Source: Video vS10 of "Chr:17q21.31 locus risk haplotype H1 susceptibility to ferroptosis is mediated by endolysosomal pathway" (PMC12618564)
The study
The authors grow neurons from human iPSCs of healthy donors carrying the H1 or H2 haplotype of the chr:17q21.31 (MAPT) locus. They culture them without antioxidants for weeks, as a model of mild chronic oxidative stress, and compare how the two haplotypes respond.

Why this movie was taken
It is one of a set of day-long recordings of H1 and H2 lines. This one shows the H1 line yemz after 5 weeks without antioxidants (-5wAO); the caption says day 8 of neuronal differentiation. Neurons were made by inducible NGN2 expression in neural progenitors and stained live with a LIVE/DEAD kit. Green is calcein, marking live cell bodies and their processes; orange-red should be the kit's dead-cell nuclear dye (colours inferred from the kit, not stated in the paper). Single panel, from tiled fields on a spinning-disk confocal, one frame about every 60 min; the printed clock runs from 0 to 22 h. Scale bar 100 µm.

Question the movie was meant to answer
Over about a day, do live and dead cells and their processes change in this culture, and if so, when and where in the field?

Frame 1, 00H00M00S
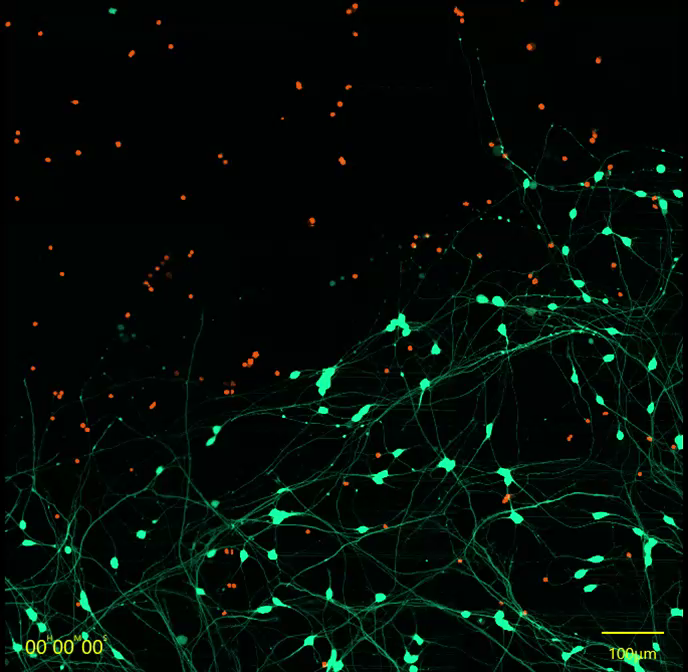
These are young human neurons, driven from progenitors by NGN2 and now at day 8, which extend neurites that adhere to one another and gather into shared bundles. Living cells cleave calcein-AM with their esterases and hold the product behind an intact membrane, so calcein fills somata and processes. The dead-cell dye reaches DNA only once the membrane fails, so it marks nuclei of cells already lost. Culture without antioxidants leaves the cells to rely on their own defences, such as glutathione and peroxide-clearing enzymes, against mitochondrial oxidants. The recording tests whether this H1 culture holds its network and survival over a day.

At the start the culture is sharply divided. On one side, bright, compact or spindle-shaped somata, some clustered, are linked by long, continuous bundles, so many neurons have intact membranes and a connected arbor. Dead nuclei are scattered among them, often beside healthy-looking cells. The other side holds mostly small, isolated dead nuclei and almost no live processes. Along the border, some neurites are thin and beaded and a few rounded cells hold little calcein, which suggests local degeneration. Whether neurons died across the bare area, or it was sparsely seeded or lost cells by detachment, one frame cannot tell.

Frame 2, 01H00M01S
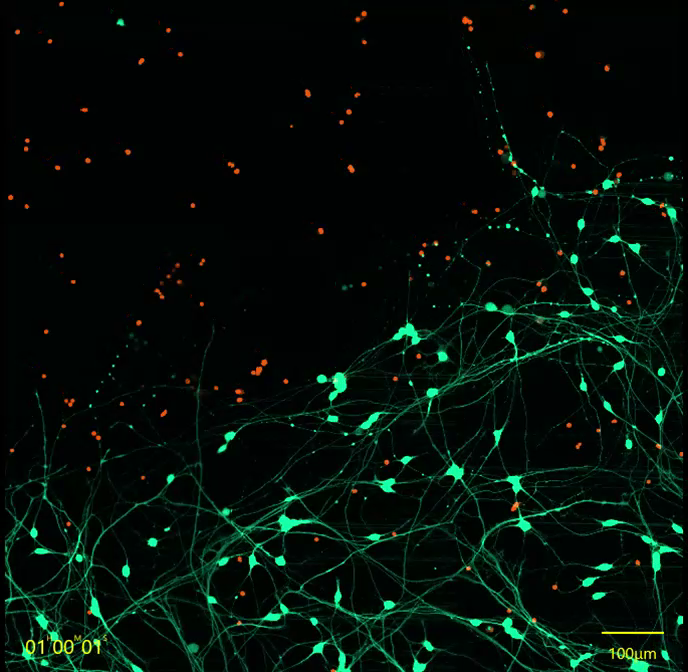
The network as a whole holds and even fills further with calcein over this hour, while individual neurons fail, mainly near its edge. Interior neurites become about a quarter brighter, probably because esterases are still releasing calcein, though a focus change could contribute. Against that rise, one of two touching bright somata near the upper edge is now a dimmer, rounded ghost while its partner stays bright, and a rounded soma at the far upper end of the network has also dimmed. Such selective calcein loss beside filling cells points to a leaking membrane rather than bleaching. Neither cell shows a clear dead nucleus yet, so their death is probable, not confirmed.

Border neurites are more beaded, with rows of separate bright varicosities. This fits focal swelling and cytoskeletal breakdown, possibly from failing calcium or energy control, though the dyes cannot show the cause.

In the edge cluster, a neighbouring soma has rounded and moved closer, perhaps pulled in by neurite tension, and a small spot of dead-dye signal overlaps the cluster. The interior bundles remain continuous. The bare area keeps largely the same dead nuclei, so these record earlier loss; the overall displacement is a field shift, not migration.

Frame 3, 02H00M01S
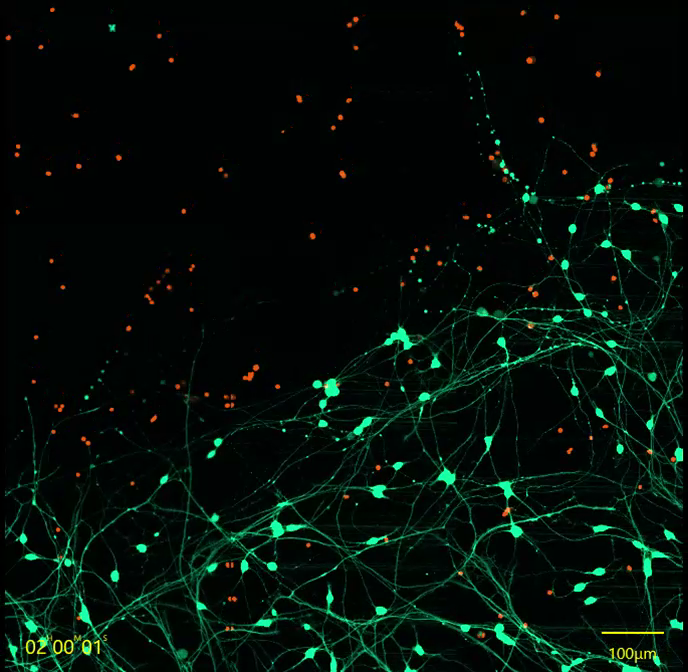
Neurons are still being lost one at a time, and loss is no longer confined to the outermost rim. At the network's upper border, a soma that was bright an hour ago has faded to a rounded ghost beside one that was already dim. An isolated soma in the denser network near the right side has become broader and dimmer, which suggests swelling with calcein leakage. Nearby, a pale, faintly dead-stained cell now has a distinct dead-dye nucleus, the clearest sign yet of calcein loss leading to membrane failure, while the two fresh ghosts have no such nucleus.

Border neurites are breaking down further: the long upper process is now largely separate, larger beads, as expected when swellings grow and the thin links between them fail. The thick interior bundles stay continuous, and one rounded soma near the edge has become angular, so rounding need not mean death.

Doubled dead nuclei in a vertical line are probably a tile-joining effect, not new deaths.

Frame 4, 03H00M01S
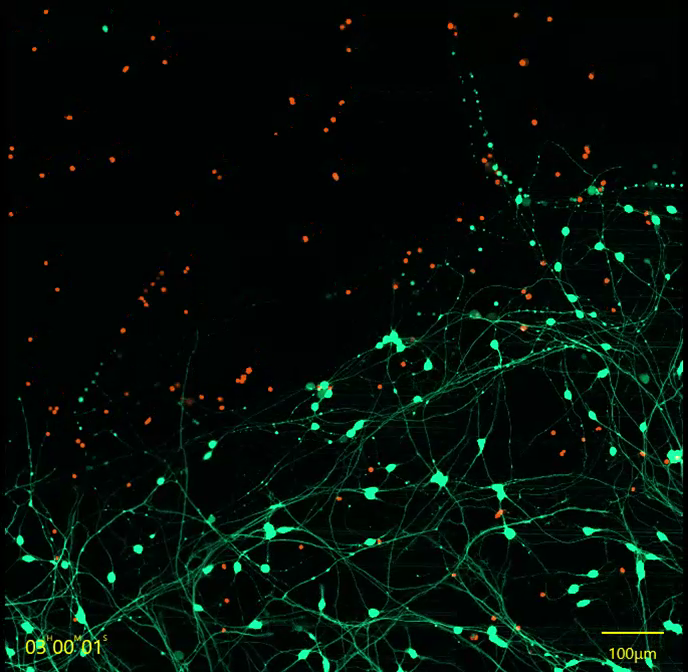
The network's border keeps losing neurons one by one, with the interior largely intact. At the upper border, a soma that was bright an hour ago is now a dim, blurred ghost, and the thin neurites around it have become fainter and more broken into beads. Soma and neurite loss coincide here, but hourly frames cannot tell which began first. In the edge cluster, one outer soma has also lost calcein while its neighbours stay bright, again favouring failure of single cells over general dye fading.

Ghosts from earlier hours stay dim and still lack clear dead nuclei, including the broad soma near the right side. Calcein loss may therefore precede dead-dye entry by an hour or more, or these cells may be stalled with partly leaky membranes.

Inside the network, one soma on the main bundle has shrunk and its stout side process has thinned, probably early retraction, yet the bundle remains continuous. The doubled nuclei are now single, supporting a tile-joining effect.

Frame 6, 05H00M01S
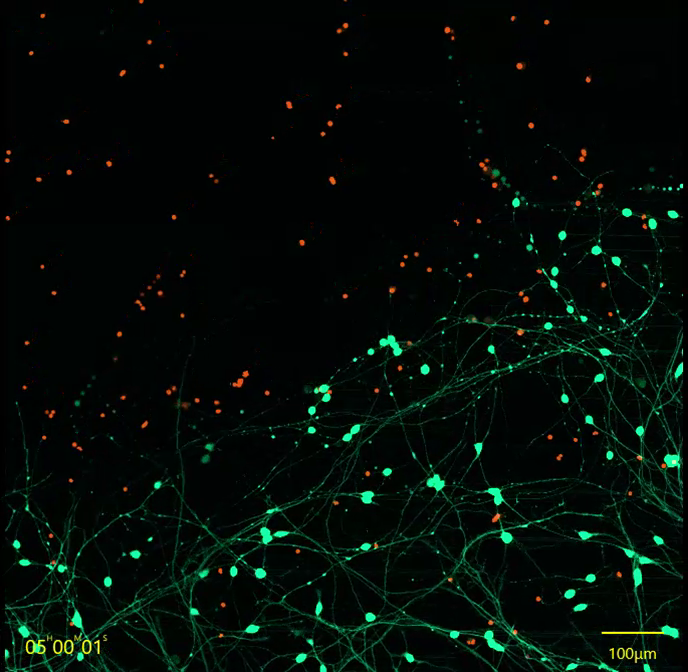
Loss along the border now runs from calcein leakage to membrane failure. In a pair of somata at its left part, one fades by 4 h and both are ghosts by 5 h. The long upper process loses nearly all calcein in its beads, so fragmentation has probably been followed by loss of membrane integrity in the pieces; in injured sympathetic axons such swellings do rupture and become permeable [PMC7508847]. The last live-looking cell in the bare area also fades. Two pale ghosts above the main bundle, bright until 1–2 h ago or more, now carry faint dead-dye signal, supporting slow dye entry after calcein loss.

Surviving neurons are remodelling: several somata slide along a shared neurite toward the border, the furthest by roughly 35 µm beyond field drift, probably by translocation or pulling by tension. Inside, an angular cell group separates into rounded lobes, and a soma above the main bundle rounds as its stout process thins, consistent with cytoskeletal retraction.

Interior bundles persist but have lost about a third of their calcein signal since 2 h and look thinner and more beaded. General dye fading or efflux may contribute, and very bright somata could hide it because their signal is saturated.

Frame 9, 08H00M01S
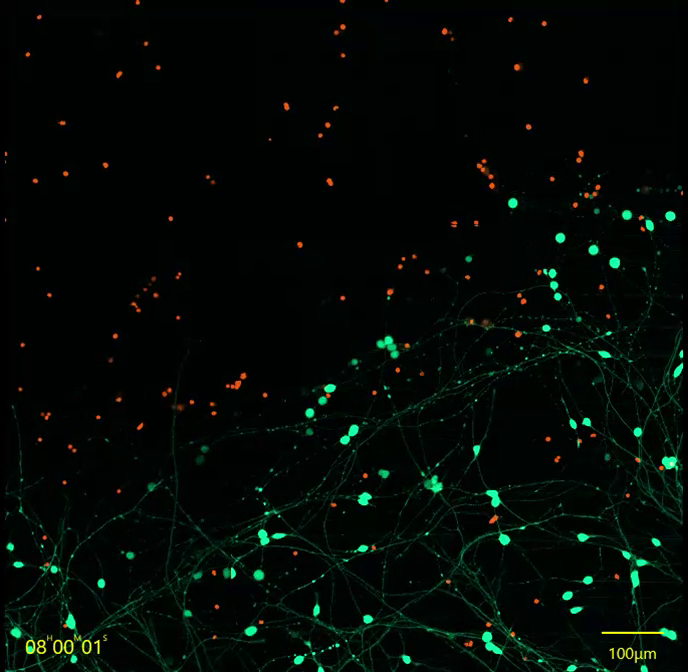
Border neurons are now losing their arbors and, soon after, their cell bodies, and failure is reaching the interior. At the upper right border, several somata have become larger, smooth spheres, still bright with calcein, while the neurites around them have broken up or vanished. Their membranes still hold dye, but the swelling probably reflects lost anchorage and failing ion and volume control.

The clearest death is an isolated soma just inside the edge cluster: it dims by 7 h, and by 8 h it is gone with a dead-dye nucleus in its place. Dye entry can therefore follow calcein loss within an hour, so slow entry is not general. Another soma above the main bundle, a ghost since 6 h, still shows no such nucleus.

By 8 h the edge cluster and several interior somata have dimmed, and deeper neurites are beading. One neuron slides about 40 µm toward a neighbour, mostly after 6 h, perhaps pulled by neurite tension. The bare area gains no obvious dead nuclei.

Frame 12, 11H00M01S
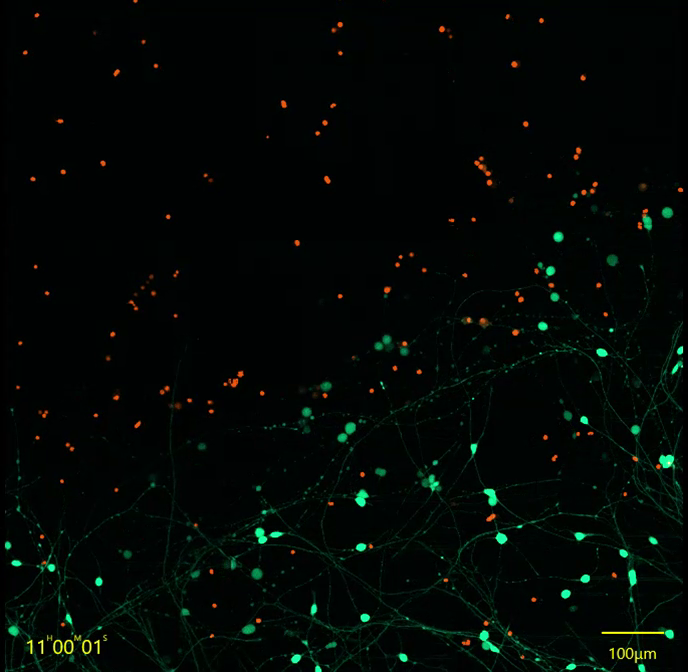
The swollen border neurons begin to reach the end point expected of failing volume control, but at very different times. Three smooth spheres at the upper right border disappear within two hours, and several others still hold bright calcein at 11 h, so a bare soma can survive arbor loss for hours before its membrane fails. Two vanish by 9–10 h without a clear dead nucleus, perhaps through lysis or detachment. The outermost disappears by 10 h and leaves a faint dead-dye nucleus by 11 h, while another fades hour by hour, suggesting slower leakage. In a nearby column of three somata, the middle one vanishes by 9 h and a dead nucleus appears there by 10 h.

The same sequence is reaching the interior. One of two neighbouring neurons rounds by 9 h, then becomes a ghost without clear dead dye, while its partner stays bright and keeps its process. The edge cluster dims and loosens, probably as adhesion fails. Near the bottom, a row of bright beads collapses between 10 and 11 h.

Deeper bundles are fainter, partly perhaps from dye loss, but many remain continuous between bright somata.

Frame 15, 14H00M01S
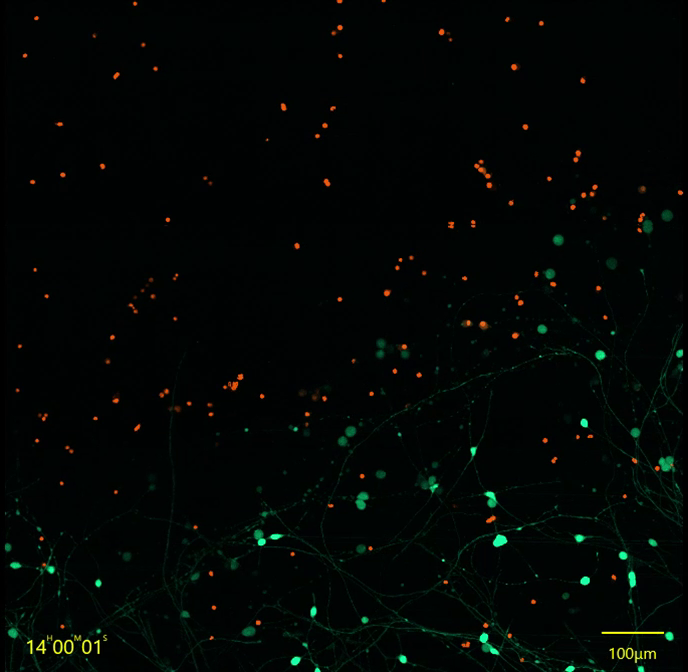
The interior is now losing neurons as well as the border, mostly through fading calcein rather than prompt nuclear staining. In the cluster near the right edge, the somata separate into rounded lobes and begin to dim between 12 and 13 h, suggesting failing adhesion and leakage together. An interior soma near the lower right fades stepwise to a ghost without a dead nucleus. By contrast, the lower soma of the edge cluster's column loses its calcein by 13 h and a dead-dye nucleus has replaced it by 14 h, so complete membrane failure still occurs.

The upper-right spheres that outlasted their neighbours, still bright at 11 h, now dim together but gradually, to about half by 14 h. Partial leakage or dye efflux from intact but arborless somata could explain this; bleaching may contribute, but nearby neurons with intact processes stay bright.

At the bend of the upper bundle, an oval soma becomes round by 13 h yet stays bright, probably an early stage of retraction. Its bundle survives, while many finer neurites nearby fade or fragment, leaving fewer connections between the remaining live neurons.

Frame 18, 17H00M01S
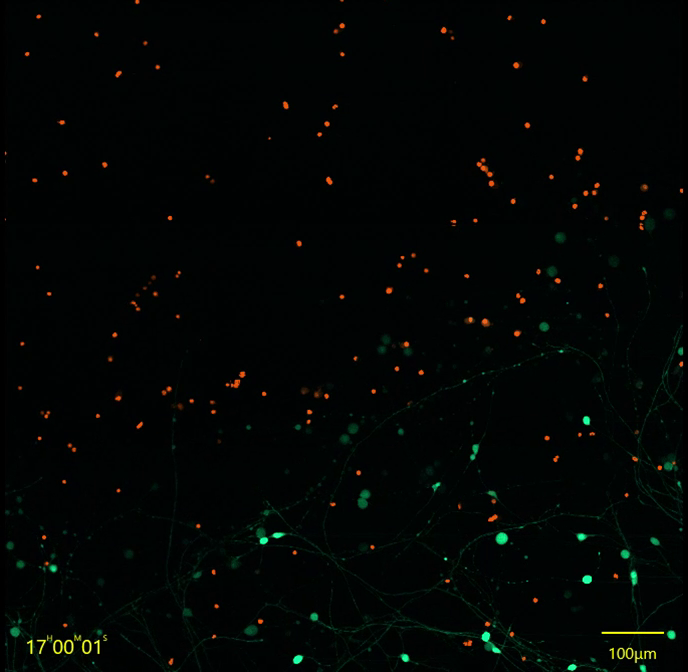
Neurons inside the network are now dying, with membrane failure following retraction at different speeds. In a touching pair above the main bundle, the round lower soma loses its calcein by 15 h, and a dead-dye nucleus appears there at 16 h and strengthens by 17 h; its partner dims over the same hours. On the right, a soma gone by 16 h leaves a faint dead nucleus at 17 h. Another interior nucleus, faintly stained for hours, brightens sharply by 17 h, so partial leakage can last a long time before the membrane gives way.

The soma that rounded at the upper bend dims by 16 h and by 17 h is only a faint trace with no dead nucleus, so it may have lysed, detached, or lost its calcein before the nuclear dye could enter. Rounding was therefore a late warning in that cell. A large angular body on the main bundle has become a smooth sphere, still bright, and a spindle-shaped neuron loses most of its upper process and resolves into two bodies, perhaps soma and a large bleb or varicosity.

Finer neurites fade further and the bend bundle is more beaded, while several lower interior neurons keep calcein. The bare area stays unchanged, so new death remains within the populated network.

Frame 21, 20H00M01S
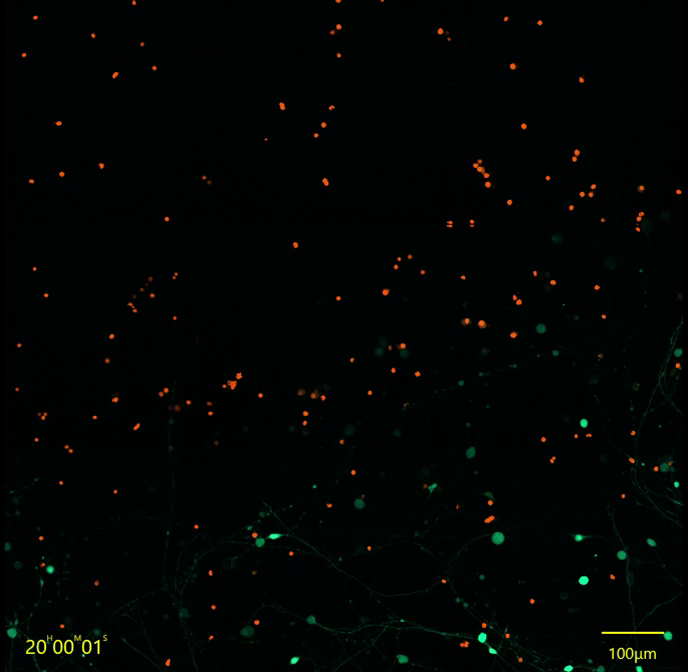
The remaining network is disconnecting: long interior neurites now break up within one to two hours. The upper bundle loses its far limb beyond the bend by 18 h, becomes a row of separate beads by 19 h, and these then fade. The branch beside the large sphere is largely gone by 19 h, and the sphere slowly dims. Loss of these shared tracks probably removes both anchorage and transport.

The two bodies of the former spindle-shaped neuron merge by 20 h into one larger, dimmer, rounded body, favouring a soma with a bleb or varicosity over two cells. A spindle-shaped neuron on the right dims by 18 h and is only a faint remnant by 19 h, without a dead nucleus.

Several ghosts now have dead-dye nuclei, including one at the left border by 20 h. Where the rounded soma at the upper bend had vanished, a small dead-dye nucleus shows faintly at 18 h and strengthens to 20 h. That neuron therefore did not detach: it lost its calcein first and its nucleus stained one to three hours later. Some bright somata survive, one with its process, as do lower and right-hand bundles, so loss remains uneven and bleaching alone cannot explain it.

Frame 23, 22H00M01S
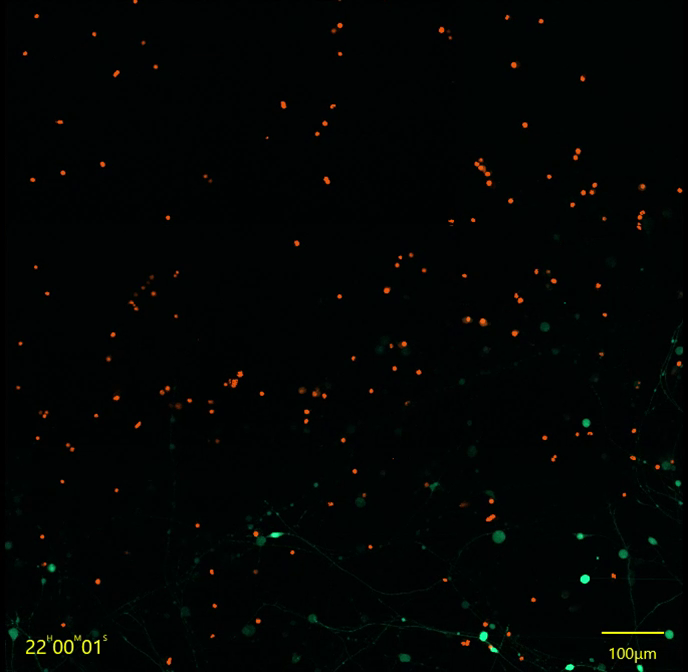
Fragmentation has now reached bundles that had outlasted the rest. On the right, long neurites are still continuous at 21 h, but by 22 h they are short pieces with bright varicosities, so breakdown takes about an hour once it becomes visible. The upper bundle's remaining beads fade almost completely, as if the fragments' membranes have failed too.

Cell bodies follow at different rates. The body formed by the former spindle-shaped neuron and its bleb dims by 21 h and is a ghost by 22 h without a dead nucleus. A bright soma near the bottom fades over the same period, and an isolated soma on the right becomes dimmer and slightly broader between 21 and 22 h, probably starting to swell and leak. Few new dead nuclei appear, so counting nuclei alone would underestimate the loss of living neurons.

A bright round soma, a spindle-shaped neuron and the lower bundle persist. Over the day, degeneration spreads from the border inward, unevenly. Oxidative stress is a plausible cause, but phototoxicity or dye stress could contribute.

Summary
These NGN2-driven H1 neurons depend on intact membranes, ion and volume control, and bundled neurites that anchor cells and carry transport. Over 22 h the network largely fails. At 0 h, calcein-filled somata and continuous bundles occupy one side, while the bare side already holds dead nuclei. Interior neurites brighten until about 2 h, probably as calcein loading continues, then fade. From 1–5 h, border neurites bead and fragment, and single somata lose calcein while neighbours stay bright. By 8 h, upper-right border neurons without arbors have become smooth, still-bright spheres, and interior cells are dimming. Some spheres vanish by 10 h, others fade from 11 h on; by 17 h interior somata round and leak and fine neurites disappear. From 17–22 h, long interior bundles break up, some within about an hour, leaving a few bright somata and a sparse lower bundle. Calcein loss is sometimes followed by dead-dye entry within an hour, sometimes many hours later or not by the end. Swelling suggests failing volume control; the molecular cause is not visible.

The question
Yes: live cells and processes decline steeply, and dead nuclei increase less. Of about 60 bright somata followed from 1 h, 32 are still bright at 11 h, 12 at 17 h and 3 at 22 h. Dead nuclei in the populated part rise from about 57 to 92, while those in the bare area stay at about 29. Neurite and soma loss begins at the border by 1–3 h, involves swollen border cells at 8 h, and reaches much of the interior by 17 h. The 0, 3, 8, 17 and 22 h frames show this. The movie answers when and where clearly, but live-cell loss only partly in amount, because bleaching or dye efflux may add to dimming. In companion day-long recordings, another H1 line (lepk, day 9) loses nearly all bright somata, whereas an H2 line (zihe, day 12) keeps about half. Fading is thus not uniform across recordings, but age, density and possibly light dose differ, so this movie alone cannot attribute the loss to oxidative stress or haplotype.

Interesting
First, arbor loss often precedes soma failure, and bare somata swell while retaining calcein (8 h), some for three hours or more. This could be axon degeneration followed by oncosis-like swelling. The order is fairly certain for upper-right cells; the mechanism is a guess. Test with SARM1 loss, caspase inhibitors, and calcium and ATP reporters at minute intervals.

Second, calcein loss and dead-dye entry are uncoupled. A soma inside the edge cluster stains within an hour, the bend soma one to three hours after it vanishes, a rim soma that dimmed at 1 h only from about 11 h, and one interior ghost from 6 h never. Ghosts may be partly leaky, pumping dye out, or losing nuclei by lysis or detachment. I am confident of the mismatch, not its reason. Test with a stable cytosolic fluorescent protein, a nuclear reporter and efflux inhibitors.

Third, loss runs broadly from border to interior: somata farther from the border tend to stay bright longer, but only moderately so, and neighbours differ, as with the spindle-shaped neuron still bright at 22 h beside a ghost and a dead nucleus. Density-dependent protection, lost neurite support or differing antioxidant capacity could explain this. So could factors released by dying neurites, since medium from ruptured axons drives degeneration of other, trophically deprived axons [PMC7508847]. Test with patterned densities, medium exchange, redox reporters, antioxidant rescue and reduced-illumination controls.

